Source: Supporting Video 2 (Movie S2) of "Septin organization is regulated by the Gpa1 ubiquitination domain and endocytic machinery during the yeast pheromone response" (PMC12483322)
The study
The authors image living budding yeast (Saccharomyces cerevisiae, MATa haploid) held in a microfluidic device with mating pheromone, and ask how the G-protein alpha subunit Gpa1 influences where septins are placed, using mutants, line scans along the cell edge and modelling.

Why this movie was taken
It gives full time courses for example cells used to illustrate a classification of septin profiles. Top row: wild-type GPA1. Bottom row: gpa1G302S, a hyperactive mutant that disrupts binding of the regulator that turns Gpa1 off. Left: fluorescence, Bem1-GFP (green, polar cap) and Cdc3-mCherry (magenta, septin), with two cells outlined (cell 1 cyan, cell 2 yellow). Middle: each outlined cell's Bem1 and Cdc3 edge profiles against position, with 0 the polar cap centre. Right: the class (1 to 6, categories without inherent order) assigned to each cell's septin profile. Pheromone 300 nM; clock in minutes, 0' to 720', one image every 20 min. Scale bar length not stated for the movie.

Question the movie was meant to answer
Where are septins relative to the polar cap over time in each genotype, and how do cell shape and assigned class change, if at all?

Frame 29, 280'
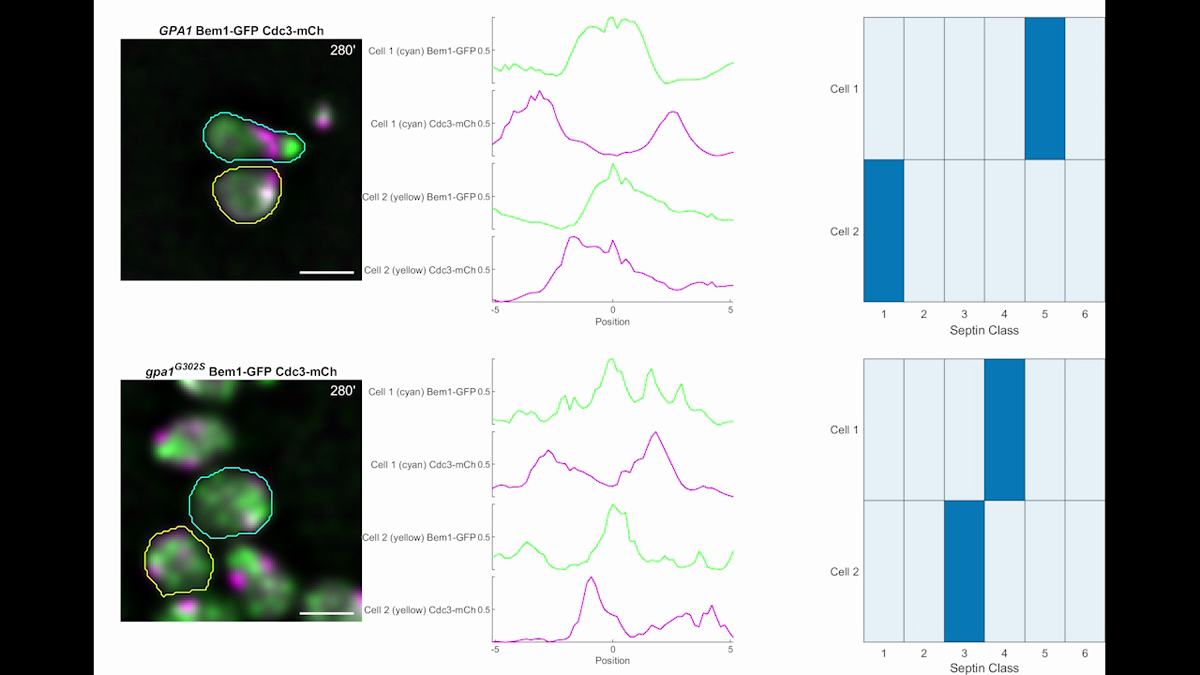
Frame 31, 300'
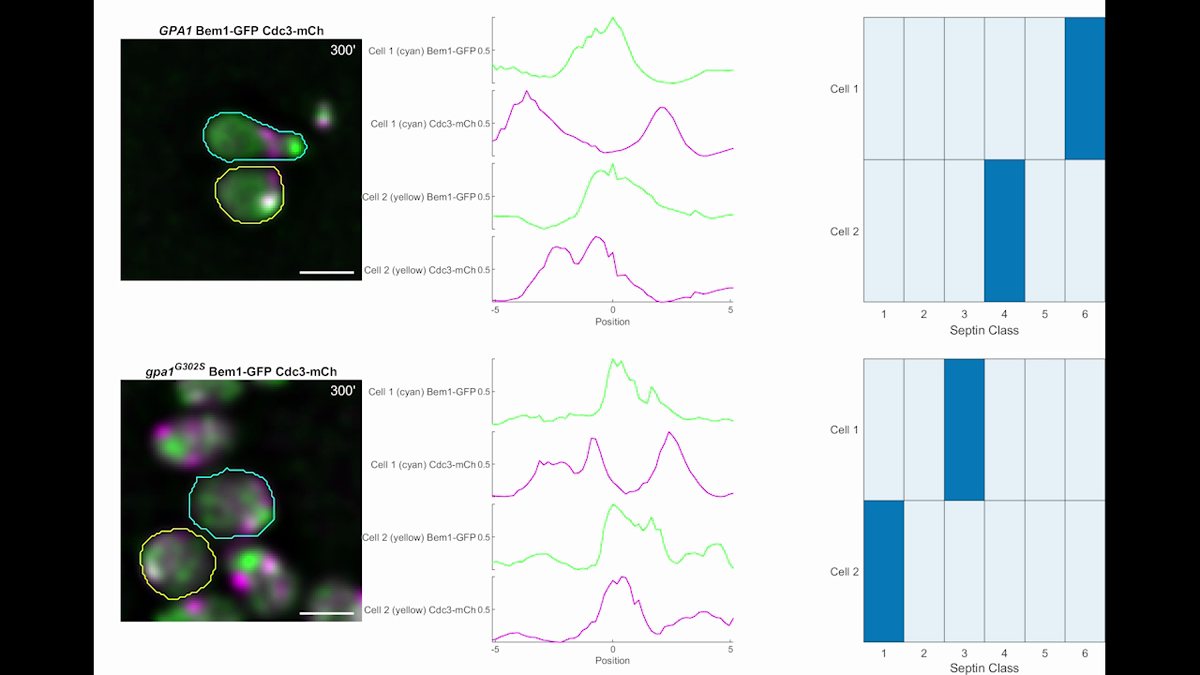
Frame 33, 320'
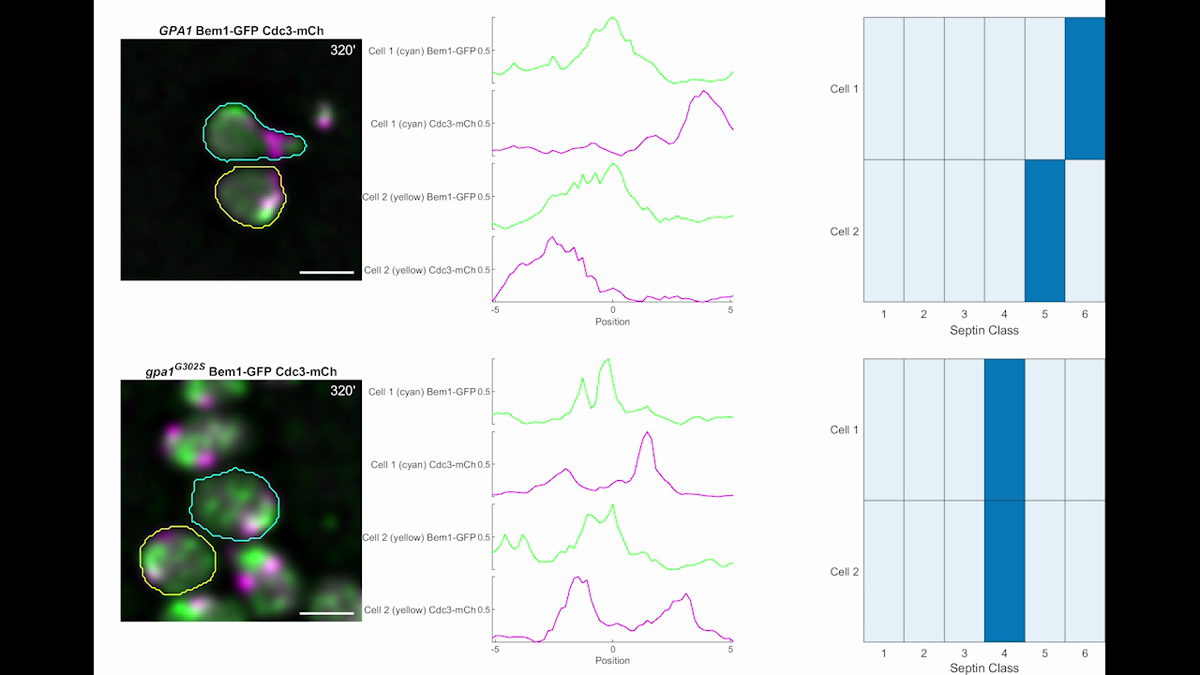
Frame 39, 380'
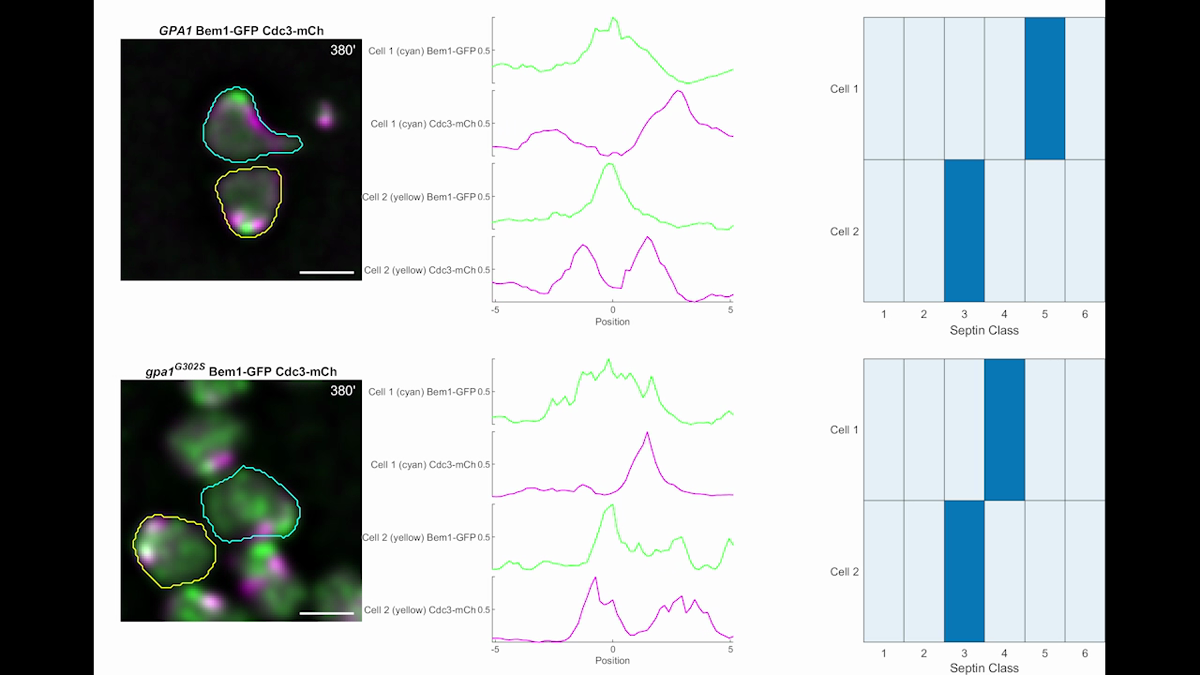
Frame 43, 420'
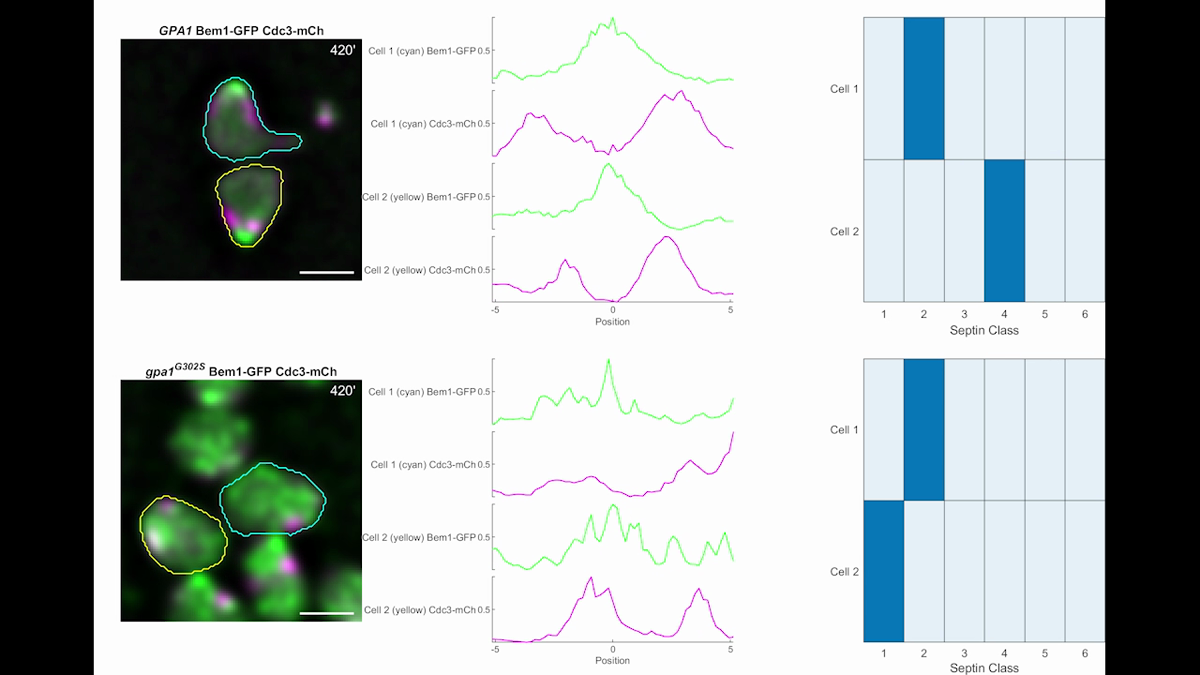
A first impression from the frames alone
A long-lived overlapping Bem1/Cdc3 site in the mutant produces no projection. Seen: although the profiles fluctuate, the image repeatedly shows a combined Bem1/Cdc3 patch on roughly the same edge of mutant cell 2 for more than three hours. The cell enlarges but does not taper there. Wild-type caps produce visible tapering within about 20-60 min of settling. Inference: unstable polarity alone does not easily explain this cell's failure to project. Septins within the cap, weak exocytosis or weak actin delivery may stop a persistent polarity site from driving outgrowth. Failed growth could equally be what leaves septins uncleared, so cause and effect are open.

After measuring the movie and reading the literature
A fixed polarity patch without a mating projection
In one of two outlined yeast cells with an overactive G protein, a polarity patch stayed on one side for about 200 minutes beside or mixed with septins, while the cell became a blunt oval instead of growing a mating projection.

Yeast exposed to pheromone normally hold a polarity cap in one place, move septins to its flanks and grow a tapered projection. The first reader noticed a gpa1G302S cell in which a combined Bem1/Cdc3 patch persisted without a projection. This concerns one of two outlined mutant cells, and no test of cause is possible with these files.

Two results weaken it. Overlap was not continuous: cell 2 was class 1 in 5 of 12 images from 260' to 480', and profiles at 320' and 360' show a septin dip at the cap. And a resampled walk of the cell's own steps was at least as stable in 26% of runs, so fixation is descriptive.

What is seen is still clear. From 300' to 500' the Bem1 axis stayed at 174 deg with SD 5.5, near the 4.4-4.7 of two settled wild-type caps. Relative radius at the mutant cap stayed 1.01-1.08 until 480' and reached 1.11 at 500', whereas 2 of 2 wild-type cells went from about 1.05 to about 1.20 within 60 min of settling. The mutant cell did elongate: eccentricity rose from 0.40 to 0.63, giving a blunt oval.

Why it did not taper is untested. One wild-type cell began tapering with septin at its cap 0.59-0.92 of maximum, similar to the mutant, so momentary overlap does not stop growth. The mutant failed to taper even while septins partly flanked its cap. Lower cap contrast is possible but overlaps wild-type values. Growth along the optical axis, cell rotation or replacement of the site between images is not excluded. The cap left at 520'-540' with old septin remaining until about 580', a pattern resembling septin chasing in budding cells, but 20-min sampling cannot test it.

It does not generalise to the mutant here. Cell 1's cap drifted and that cell partly tapered (1.22 at 400'-420'), and an unoutlined neighbour narrowed with Bem1 at its tip. A wild-type cell also had an overlapping, moving cap without taper late on. The other movie has no fluorescence and another strain.

The source already reports central septins, retained class 1 and rounded mutant cells, and asks whether septins or shape come first. Its opened kymographs are aligned to Bem1, hiding residence. What remains is a single-cell detail of a known phenotype. A side result is that the paper's mutant class 2 example, this cell at 340', appears to be centred on an outline bump (inferred).

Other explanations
(1) Septins in the cap, or poor vesicle or actin delivery, block outgrowth (about 15%). For: no taper at 420'-480' when class 1. Against: no taper earlier, when septins partly flanked; wild-type lower cell began tapering with septin at the cap 0.59-0.92 of maximum at 360'-400', similar to the mutant's 0.56-0.88 at 340'-480'. Not tested causally. (2) Outgrowth along or tilted to the optical axis (about 10%). For: no z view; a central signal brightens at 460'-520'. Against: the patch sits at the cell edge most of the time. (3) Rotation or successive sites imitating persistence (about 10%). For: the centroid moved 26 px upward from 360' to 440', 20-min sampling, and the 26% resampling result. Against: septin spot and long axis stay roughly aligned. (4) Limited residence: the patch moved before and after, so instability may still matter; it does not by itself explain 300'-480'.

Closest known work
PMC12483322 (source, opened in parts) is nearest: same mutant and overlap at population level. Left as new: only the lab-frame residence of one cap measured against tip shape in one cell. It cites Kelley 2015, which was not found or opened, so earlier reports of this shape are not excluded. PMC3730058 (passages opened): in budding, exocytosis hollows a septin cap into a ring; in latrunculin, Cdc42 leaves and septins chase it with about 12 min delay. The cap leaving here is similar in outline only; 20-min sampling cannot test that lag. PMC7872284 (passages opened): modelled mating growth arrests when the cap wanders; here taper is absent while the cap is roughly fixed. PMC9394524 (passages opened): uses gpa1G302S for Fus3 localisation; no cap-residence or shape result in the passages read.

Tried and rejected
Rejected: isotropic growth (eccentricity rises); overlap throughout (5 of 12 class 1); overlap at one moment as a sufficient block; the 340' class 2 as real clearing (inferred). Also against mutant specificity: the wild-type upper cell late in the movie (640'-720') had an overlapping cap (correlation 0.66-0.85, contrast 1.63-1.91) with radius at cap 0.80-0.99, though its cap moved. Saturation at most 0.7% of the box. Failed or weak steps: a check (import error), a check (missed outlines, replaced by), a check (wrong paper). Absolute brightness was not compared.

